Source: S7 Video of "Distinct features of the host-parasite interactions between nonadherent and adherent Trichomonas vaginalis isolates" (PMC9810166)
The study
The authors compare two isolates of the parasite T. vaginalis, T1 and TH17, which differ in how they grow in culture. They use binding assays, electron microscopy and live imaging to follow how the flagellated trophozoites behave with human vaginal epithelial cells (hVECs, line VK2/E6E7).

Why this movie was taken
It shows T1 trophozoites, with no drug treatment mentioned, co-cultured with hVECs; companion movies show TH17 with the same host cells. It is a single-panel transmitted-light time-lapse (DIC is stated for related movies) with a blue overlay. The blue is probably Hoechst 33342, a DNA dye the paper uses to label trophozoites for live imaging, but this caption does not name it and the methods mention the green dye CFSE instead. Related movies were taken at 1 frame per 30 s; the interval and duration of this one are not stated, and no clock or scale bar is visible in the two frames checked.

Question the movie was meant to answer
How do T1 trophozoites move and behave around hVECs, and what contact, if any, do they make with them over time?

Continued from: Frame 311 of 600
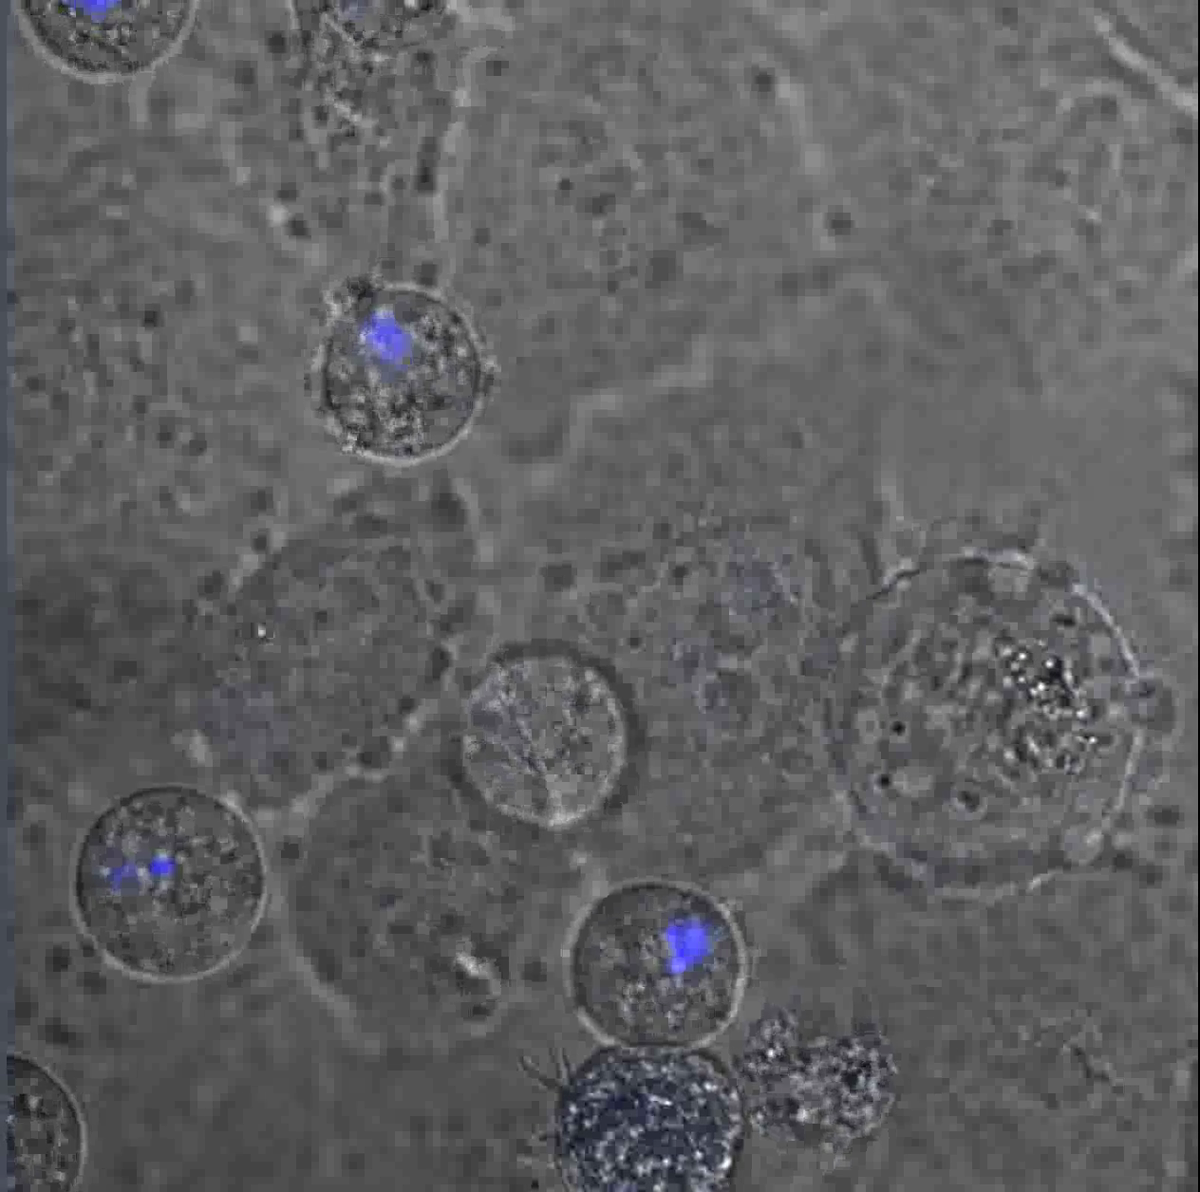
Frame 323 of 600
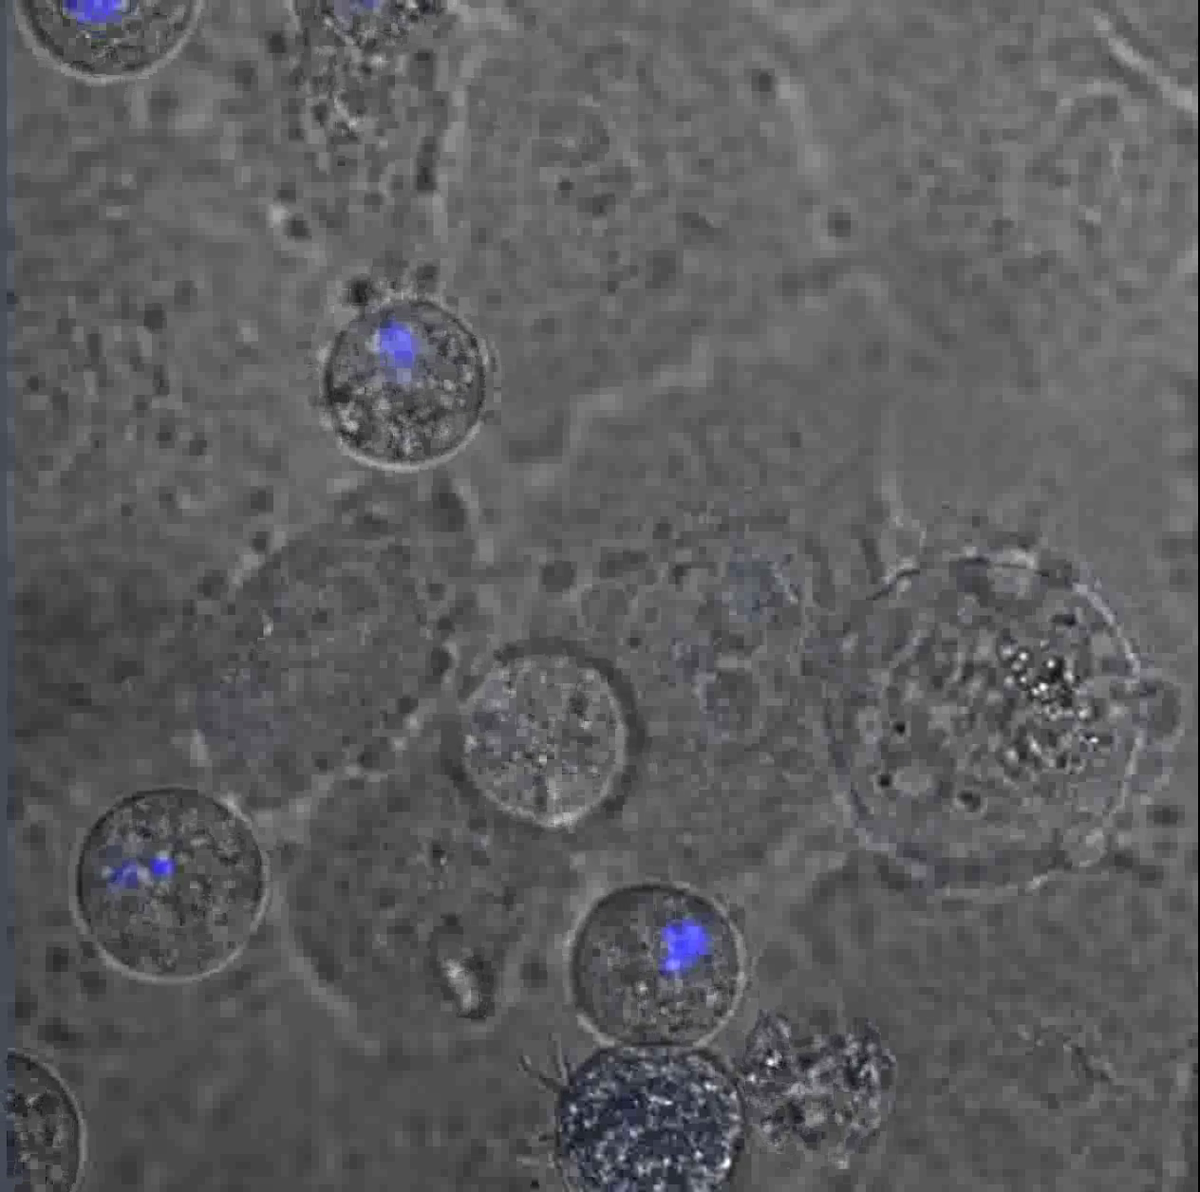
The ruffled cell is still letting go of the epithelium slowly. It creeps a little farther from the host-cell border, so its drift had not ended, and its margin becomes smoother as the small knobs fade. The dark body at its border-facing edge stays behind, so it was probably a host structure or detached fragment and not a ruffle. Its granules rearrange while the nucleus keeps nearly the same side, fitting internal flow with at most a slight tilt.

In the central cell, granules change places but a short streak returns to the same bright spot on the lower margin, where the earlier protrusion had stood. A line that keeps one end fixed while granules move around it fits an internal fibre such as the axostyle better than granules that happened to align, although no label identifies it.

The two-body and lower cells hold their places without flattening. A refractile, rod-like body over the neighbouring host cell swivels, through intracellular transport or as a loose surface particle. The host borders show no new retraction.

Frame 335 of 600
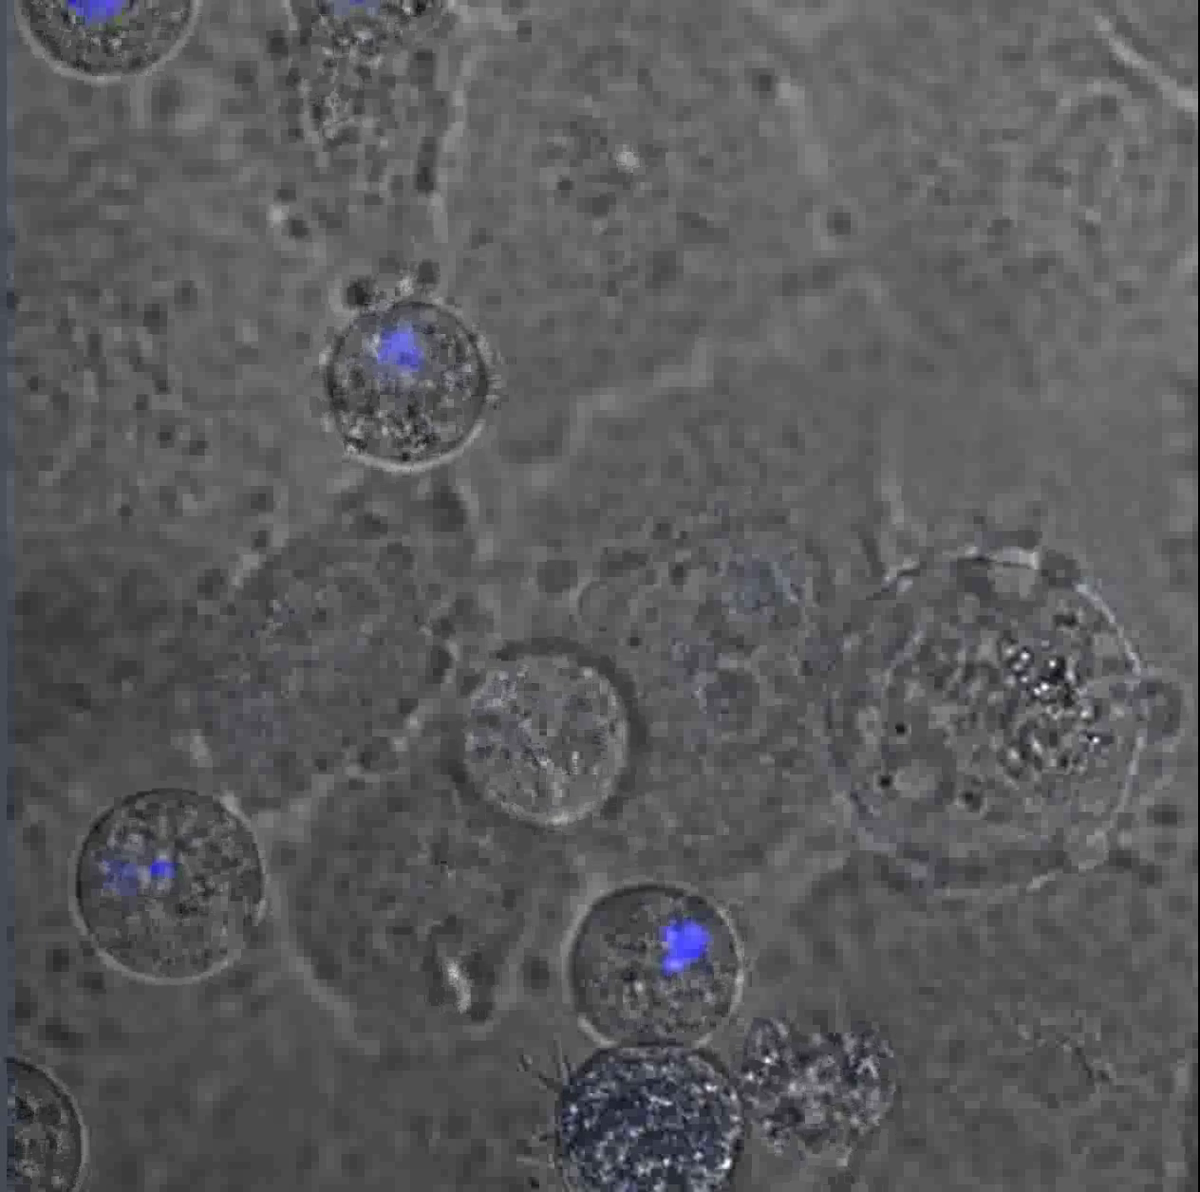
The rounded cells are now almost motionless over the epithelium, and most of the visible activity is inside them. In the central cell the granules keep re-sorting, yet a streak again meets the bright spot on the lower margin for most of the interval, with the outline fixed throughout. That persistence supports a lasting internal fibre with granules jostling or drifting around it. Granule movement of this kind needs no motor activity, so it is weak evidence that this cell is healthy, and without a clear labelled nucleus its identity as a trophozoite also stays uncertain.

The ruffled cell's slow departure from the host border has almost paused, and its margin remains finely uneven without spreading. In the two-body cell, one body softens while the other stays compact, probably a slight internal shift or tilt out of focus. The rod-like body still shifts its angle in place, and the host borders hold.

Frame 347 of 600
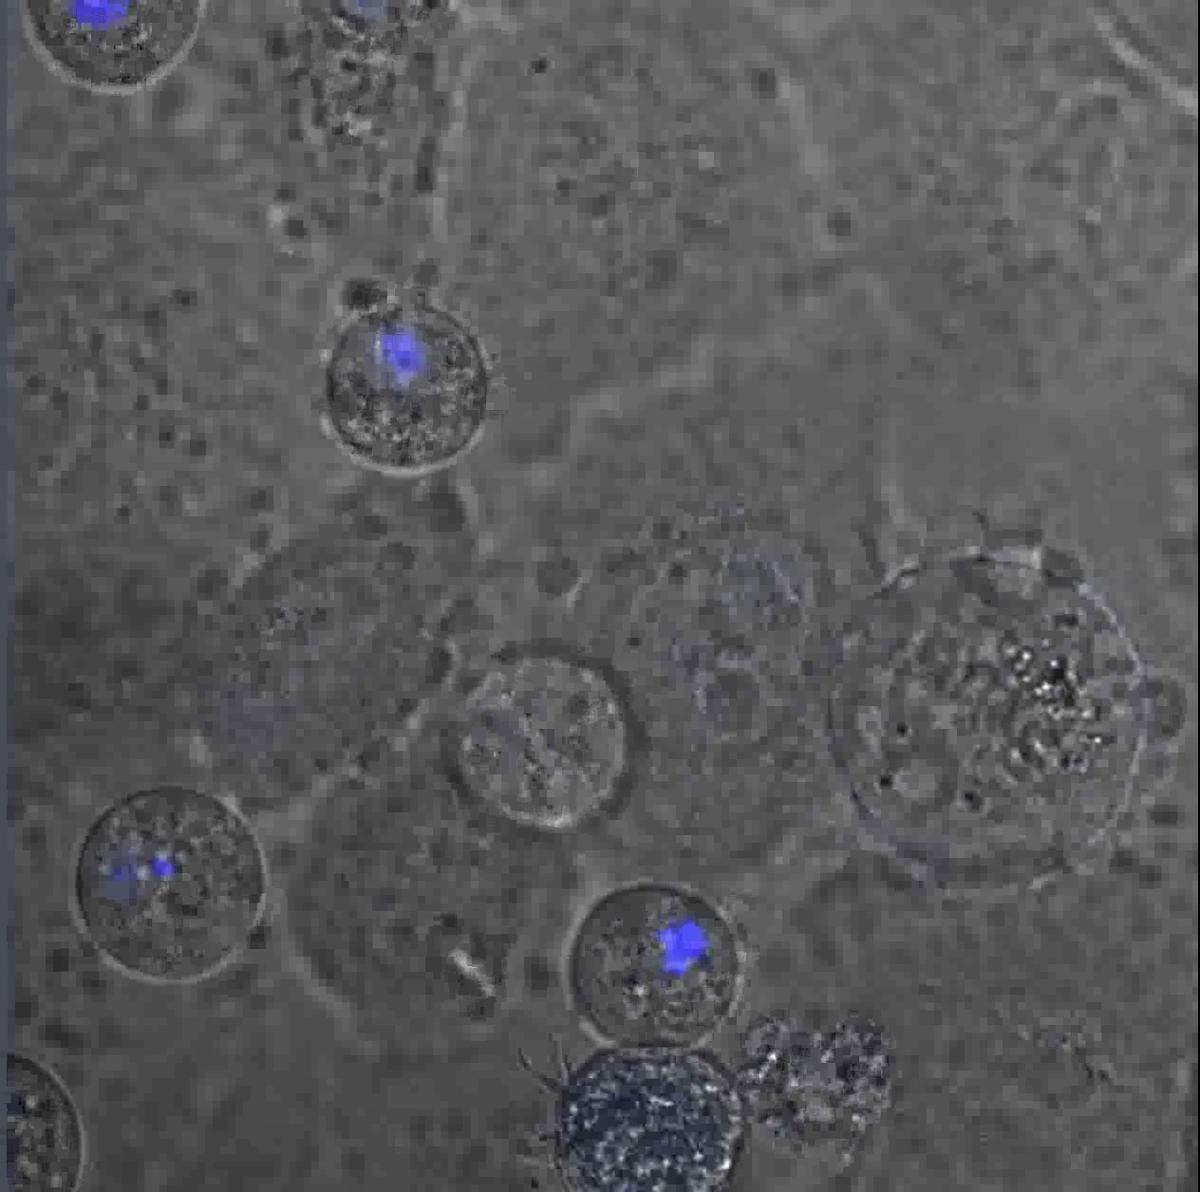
The rounded cells remain parked over the epithelium, and the longest-lasting contact in view is between two round cells, not a parasite spread on its host. The lower cell still abuts its densely granular neighbour, as it has since early in the movie. In other work, trichomonads clump with one another, and more adherent strains tend to clump more, but this pair could simply be touching, and the neighbour's identity is unsettled. Its filaments again keep their posture, which argues against beating flagella.

The ruffled cell has stopped drifting, its nucleus still facing the host border. The cell at the field edge above it creeps slightly farther into view, so a little slow movement persists. In the central cell, granules form a loose diagonal band partway through, then scatter again, consistent with jostling or weak flow.

The rod-like body swivels early and then holds its new angle, as a loose particle caught on the host surface might. No parasite flattens and the host borders hold.

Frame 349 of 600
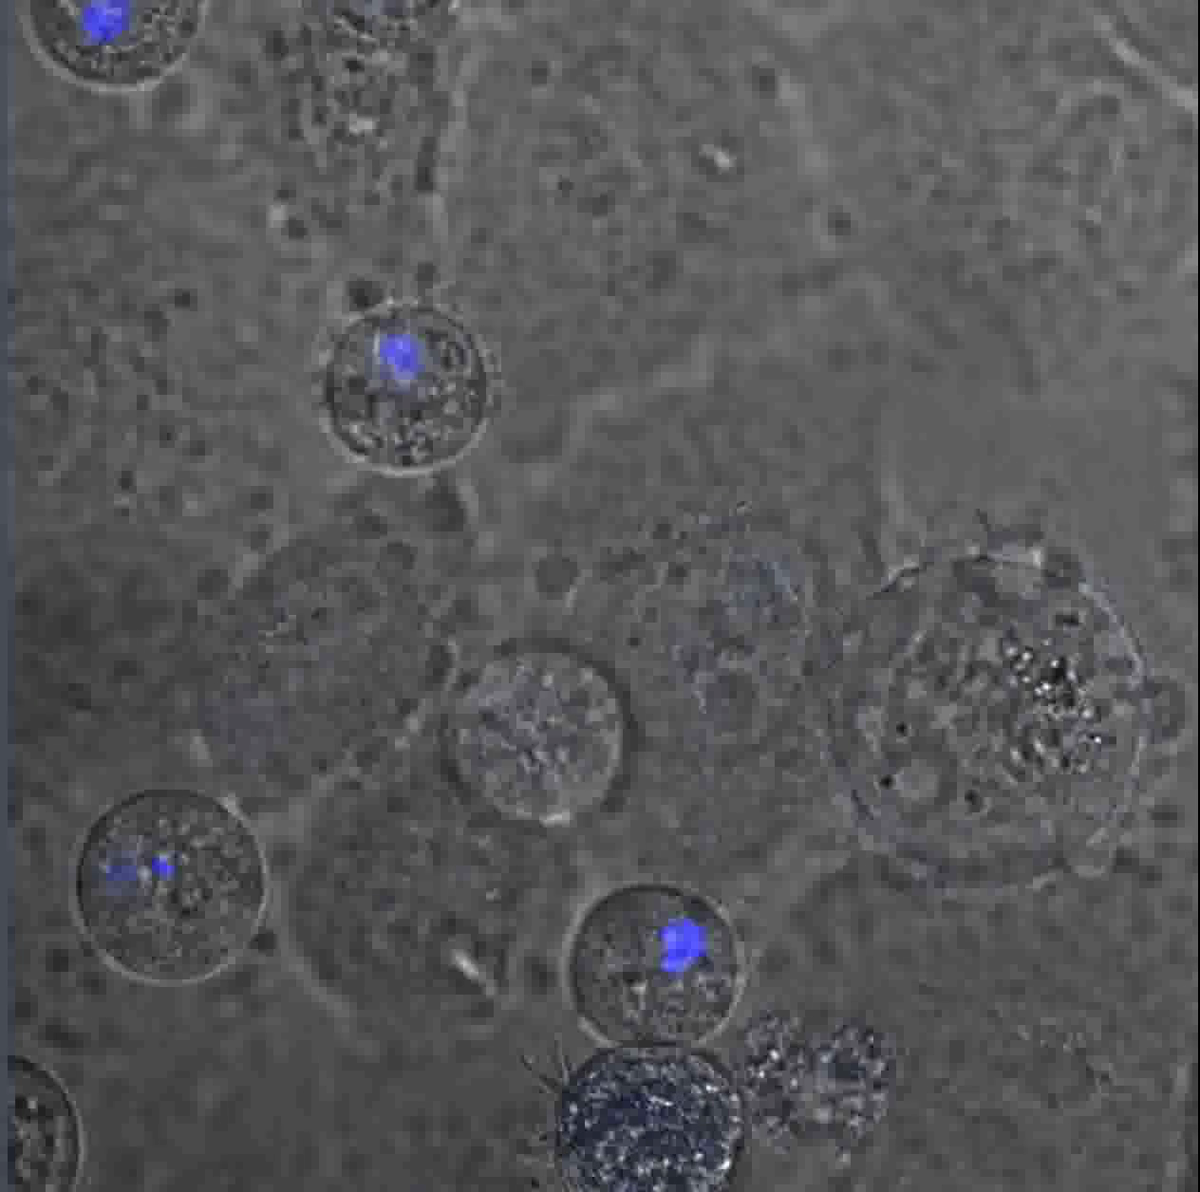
The parasites' contacts do not change over these three frames, and the only motion that stands out is a slight roll in the cell at the field edge. Its nucleus moves inward while its outline stays put, so the cell or its contents are turning without travel. The ruffled, two-body and lower cells keep their places and nuclear positions, and none flattens onto the host.

The central cell's diagonal granule band lasts one frame, then breaks up as granules in the ruffled cell also look rearranged. Because several cells change at the same step, and part of a host border fades with them, a small shift in focus or image refresh could account for much of this; I would not read it as a burst of flow.

A second refractile body brightens and looks elongated over another host cell, much like the swivelling rod. That makes loose particles, or perhaps host granules tumbling in place, more likely than directed transport.

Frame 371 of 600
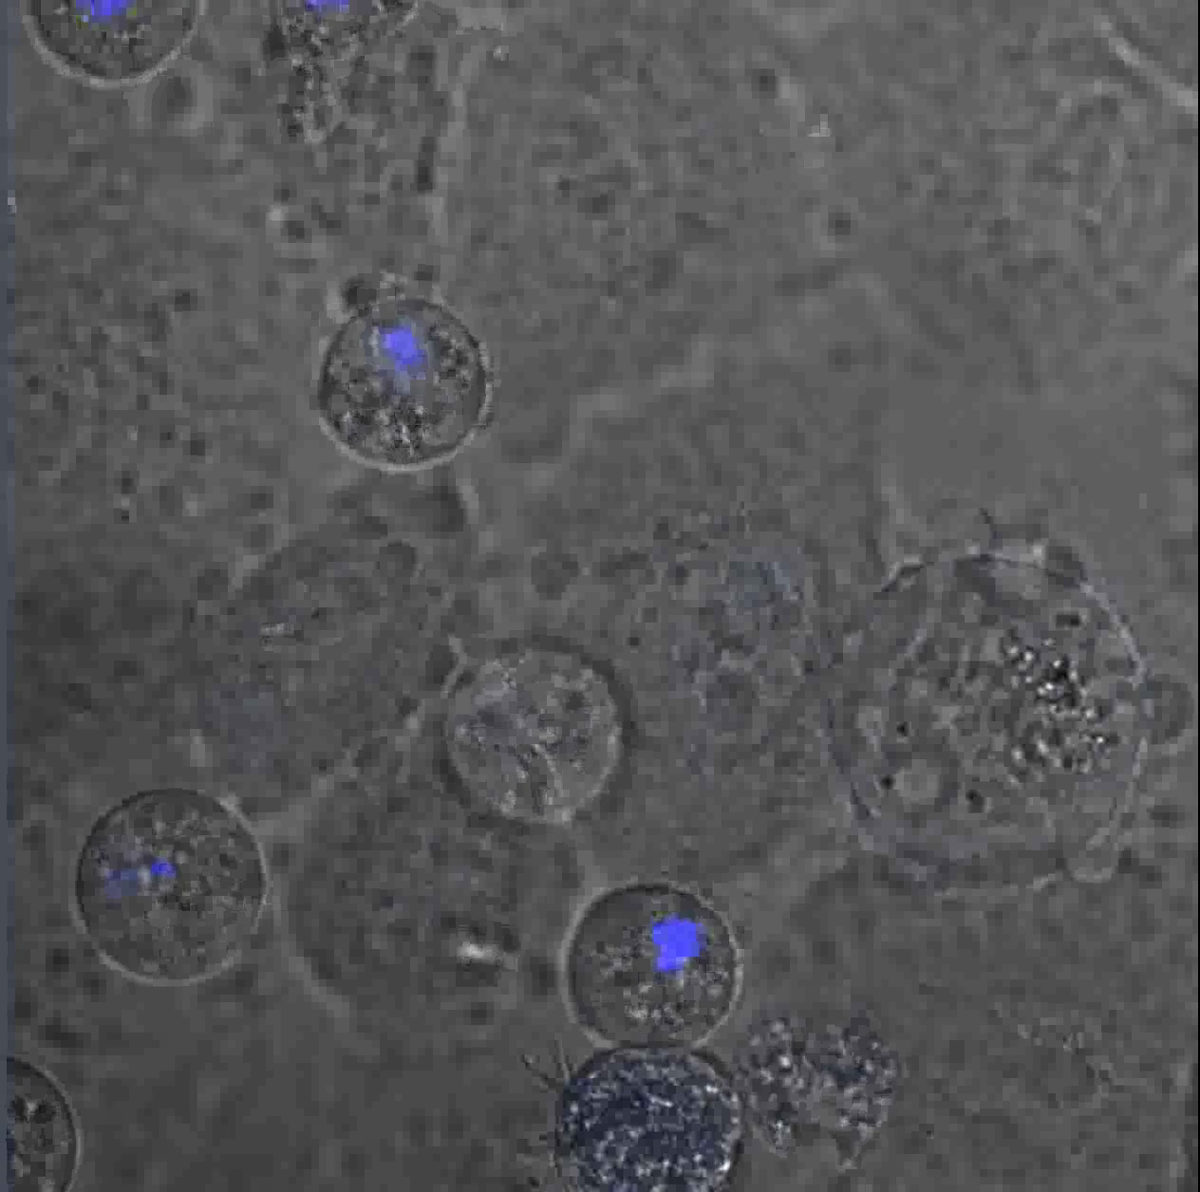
The T1 cells still do not settle: the ruffled cell reverses its slow departure and creeps back toward the host-cell border by a small fraction of its diameter. It now lies against the dark body it had left behind, and fine knobs line its border-facing edge, but it stays round. Such small back-and-forth movement fits weak, reversible tethering rather than progressive detachment or adhesion.

At the field edge, a ragged granular cell shifts sideways and a labelled body comes into view late. Its irregular outline makes it a possible amoeboid trophozoite or a damaged cell, but too much is hidden to decide.

In the central cell, the streak lengthens toward the middle of the cell while its outer end stays on the same spot of the lower margin, which further favours an internal fibre such as the axostyle. On the fringed host cell, the clear domes keep growing slowly.

The second refractile body travels across its host cell, so it is not tumbling in place as I suggested; drift of a loose particle or intracellular transport would fit. The first rod only swivels.

